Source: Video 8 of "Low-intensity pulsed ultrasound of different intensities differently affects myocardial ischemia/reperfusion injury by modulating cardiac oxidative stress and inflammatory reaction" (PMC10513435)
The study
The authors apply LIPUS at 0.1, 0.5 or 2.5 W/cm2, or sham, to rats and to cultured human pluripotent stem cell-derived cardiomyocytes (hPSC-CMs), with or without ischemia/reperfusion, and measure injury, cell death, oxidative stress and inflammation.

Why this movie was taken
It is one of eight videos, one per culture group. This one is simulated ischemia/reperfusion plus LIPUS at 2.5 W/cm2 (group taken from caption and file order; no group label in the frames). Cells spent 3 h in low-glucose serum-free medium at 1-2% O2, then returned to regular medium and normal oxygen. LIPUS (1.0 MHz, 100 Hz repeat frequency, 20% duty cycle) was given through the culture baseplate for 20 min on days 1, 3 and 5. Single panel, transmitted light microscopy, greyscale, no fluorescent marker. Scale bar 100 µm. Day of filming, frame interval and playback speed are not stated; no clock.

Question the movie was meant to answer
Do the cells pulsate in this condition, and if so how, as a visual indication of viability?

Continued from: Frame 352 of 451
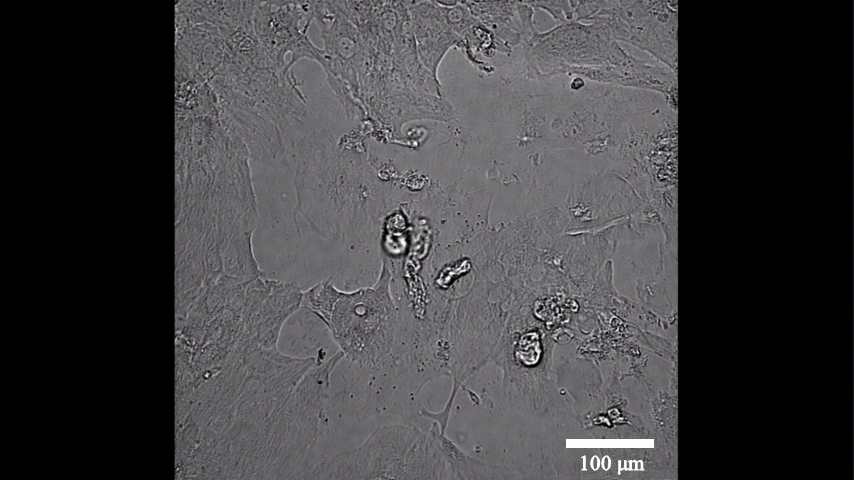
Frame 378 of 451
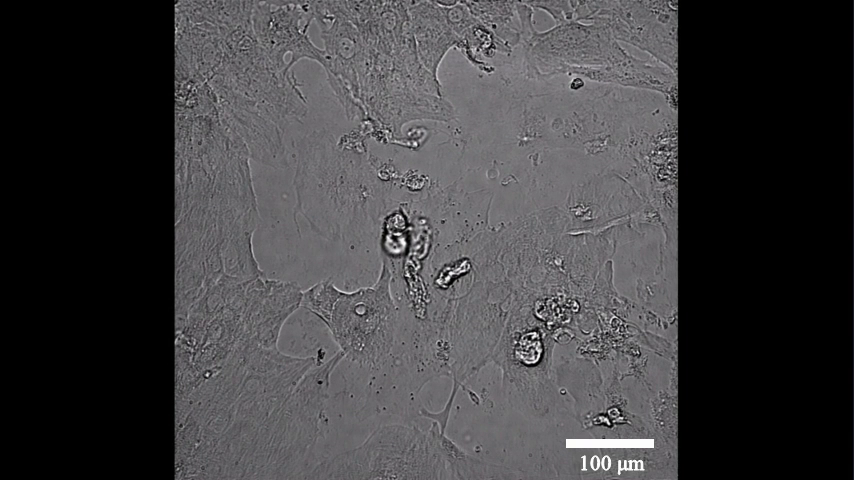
The sheet relaxes from its twelfth contraction and starts a thirteenth. The flat cells are half relaxed by about frame 356 and near rest by frame 363, and they stay quiet to frame 375. At frame 376 they shorten again, and they are still shortened at frame 378. The fibrous sheet by the large gaps is displaced by about 1.2 µm and the band above them by about 0.9 µm. The clump above the large gap is carried with them.

The rounded body and the granular clump are pulled at frame 376 but have begun to spring back by frame 378, while the flat cells remain shortened. The body alone would make frame 378 look like rest.

The onset comes about 28 frames after the last, within the usual spread. A run of closely spaced beats could leave calcium building up between contractions, which would slow relaxation or make it incomplete. Neither is apparent, so calcium removal probably keeps up with release.

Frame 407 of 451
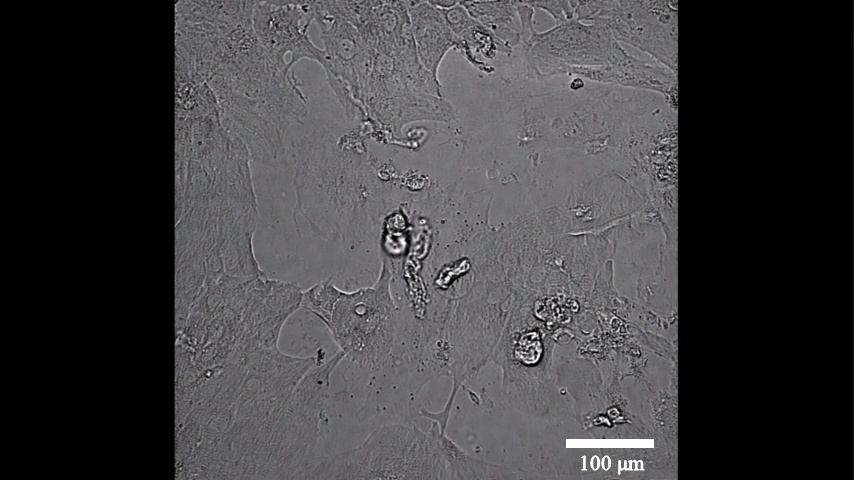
The sheet relaxes from its thirteenth contraction and rests. The flat cells are half relaxed by frame 382 and mostly recovered by frame 385. A slow tail ends by about frame 393, and they then stay quiet to frame 407. The clump above the large gap returns with the band around it and is still at rest at frame 407. The rounded body keeps its relaxed width and texture over the same rest.

The fast recovery and slow tail match earlier cycles, so calcium removal and release of myosin from actin are not slowing after thirteen beats. The sheet comes back to nearly the same resting shape, which argues against creeping contracture and against cells tearing loose under repeated load.

The thirteenth onset was near frame 376, so at about 30 frames the next beat is due near frame 406 to 408. The rest at frame 407 is therefore an ordinary diastole near its expected end, and not a failed impulse.

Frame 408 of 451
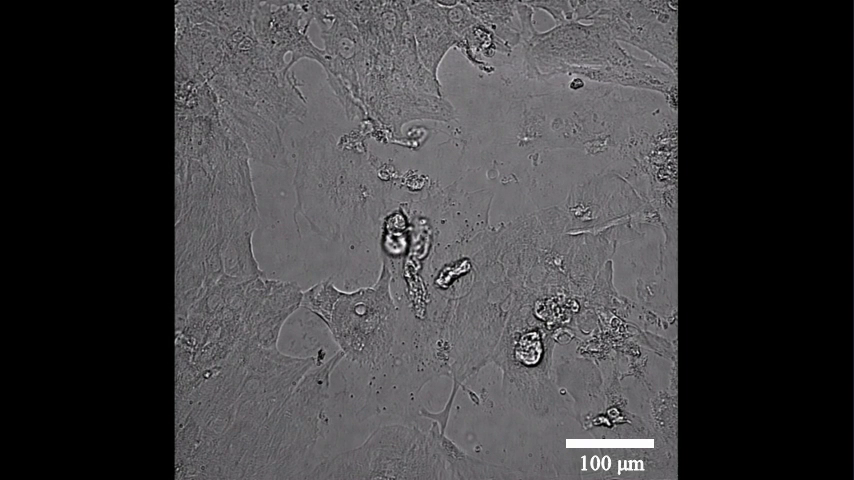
The sheet contracts a fourteenth time. Between frames 407 and 408 the fibrous sheet by the large gaps is displaced by about 1.2 µm and the band above them by about 0.8 µm, in the same directions as before. The clump above the large gap is carried with the band in this same frame, so neither side leads visibly. The impulse may cross the field faster than the recording can resolve.

The rounded body narrows slightly but is already displaced in its rebound direction. Its brief pull was therefore probably missed, and the sheet may have been caught just after its peak. The same reason would make the displacement look a little smaller than at frame 348.

The onset comes about 32 frames after the thirteenth, at the long end of the usual spread. Excitability, calcium release and sarcomere function are still intact, and relaxation is not yet visible.

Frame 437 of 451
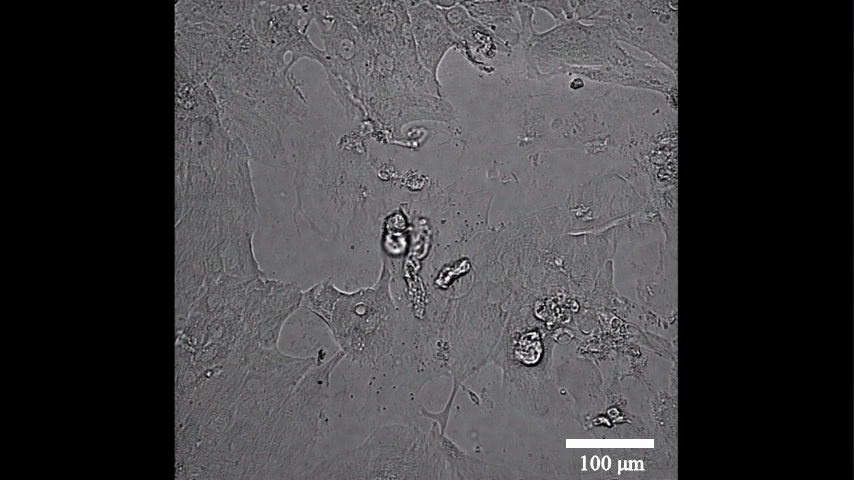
The sheet relaxes fully from its fourteenth contraction. The flat cells stay shortened to about frame 413, are half relaxed by frame 414 and close to rest by frame 416. A slow tail ends by about frame 424, and they then rest to frame 437. The clump above the large gap returns to its resting shape with the band around it. The rounded body and the granular clump settle back from a small displacement.

Calcium removal and release of myosin from actin therefore still complete well within one cycle. The flat cells beside the gaps recover their concave margins after being pulled, so they remain anchored under tension and are not merely still.

The next beat is due near frame 438, so the quiet at frame 437 is again ordinary diastole. Cells in the narrow bridges between the gaps have moved by only a few tenths of a micrometre on each beat. They may be non-myocytes carried by their neighbours, or myocytes held too firmly to shorten.

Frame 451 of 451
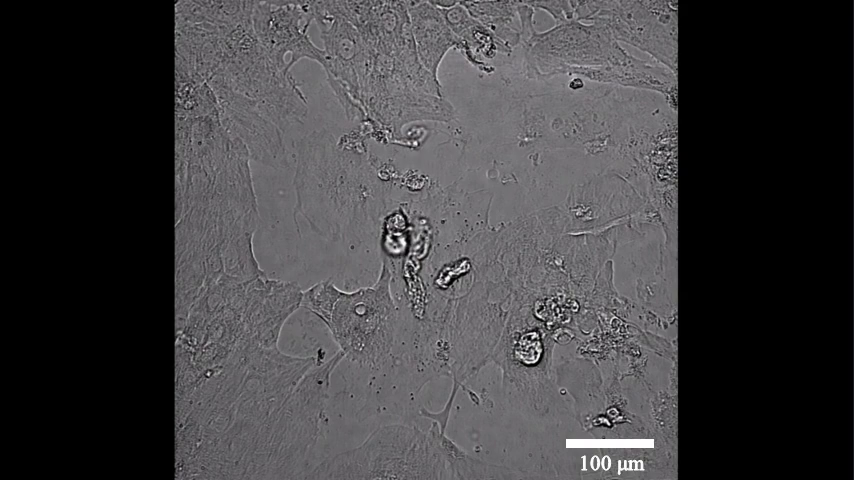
The sheet contracts a fifteenth time, at frame 438, and relaxes before the movie ends. The fibrous sheet by the large gaps is displaced by about 1.3 µm, the thin bright cell edge beside the granular clump by about 1.2 µm and the band above the gaps by about 0.9 µm. The clump above the large gap is carried nearly 4 µm. The flat cells are half relaxed by about frame 444, near rest by frame 447, and quiet to frame 451.

Fifteen beats spaced 24 to 32 frames apart, mostly about 30, show a regular rhythm with modest variation and no missed beat. Displacement of the fibrous sheet stays between about 1.2 and 1.6 µm from first to last, so there is no visible fatigue.

The cells do pulsate here, together over much of the sheet. That shows surviving excitability, calcium cycling, ATP supply and coupling. The still bridges and refractile bodies remain unproven as living myocytes. Without the other groups, ischemic injury, ultrasound and patchy culture cannot be separated.

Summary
In cardiomyocytes, depolarisation admits calcium, released stores engage sarcomeres, and SERCA (needed for calcium transients in stem cell-derived myocytes, PMC3069979) and sodium-calcium exchange then allow relaxation. This movie shows only the mechanical result, in an incomplete sheet of anchored cells. The sheet contracts fifteen times, with onsets near frames 25, 52, 82, 114, 144, 168, 198, 230, 258, 288, 318, 348, 376, 408 and 438. Intervals run from 24 to 32 frames, with a mean of about 29.5 and no missed beat. Flat cells on both sides of the gaps shorten together, typically by 1 to 1.5 µm. The patch beside the granular clump draws in by about 3%, and the clump above the large gap is carried up to 4 µm. Shortening develops within about four frames, the limit of the recording. It is half released about four to nine frames after the beat is first seen and is essentially over by 10 to 15. The fibrous sheet moves by 1.2 to 1.6 µm from first beat to last, so there is no visible fatigue. The gaps and thin process stay still, and the cell bridges barely move.

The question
The cells pulsate, weakly but regularly, together over much of the sheet. Frames 114, 168 and 348 show it shortened; 140, 257 and 434 show it at or near rest. With no frame interval or stated playback speed, beats per minute cannot be given. Repeated contraction and full relaxation imply living, excitable, coupled myocytes with usable calcium and ATP in several parts of the field. This is stronger evidence of viability than one active patch would be, but not for every cell: non-myocytes can be carried passively. In the companion movies, a typical point moves about 0.2 µm per beat after ischemia/reperfusion without ultrasound, 0.4 µm here, 0.4 to 0.5 µm with this ultrasound dose alone, and about 0.9 µm in the untreated sham and after ischemia/reperfusion with 0.5 W/cm2. Each is one field with its own cell coverage, so the ranking suggests, but cannot show, benefit or harm. In other work, hypoxia slows the beating of such cells and most electrical changes revert on reoxygenation, while sarcomere damage does not (PMC9792238). Preserved rhythm with small movement would fit that, as would sparse cells.

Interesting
First, separate groups of flat cells shorten toward different centres within the same recorded frame, on both sides of broad gaps. A shared impulse through remaining bridges or through cells out of view is the likely cause; mechanical triggering is the alternative. I am confident of the co-timing, not of the route. Fast voltage imaging with contraction blocked by blebbistatin, then partial gap-junction block, would separate them.

Second, the rounded body and granular clump are pulled for only two or three frames, then swing past rest while the flat cells stay shortened. Early relaxation of the cells beneath them, or a tug between neighbours, could explain this. The timing is clear, the cause uncertain. Calcium imaging with a death dye, then troponin T staining of the same field, would show whether they are myocytes or passengers.

Third, the interval shortened once, to about 24 frames, then returned to 30 with no loss of displacement. This may be an early impulse or normal pacemaker variation; timing is limited to a few frames because the recording repeats images, so confidence is low. Longer recordings on multielectrode arrays would test it.

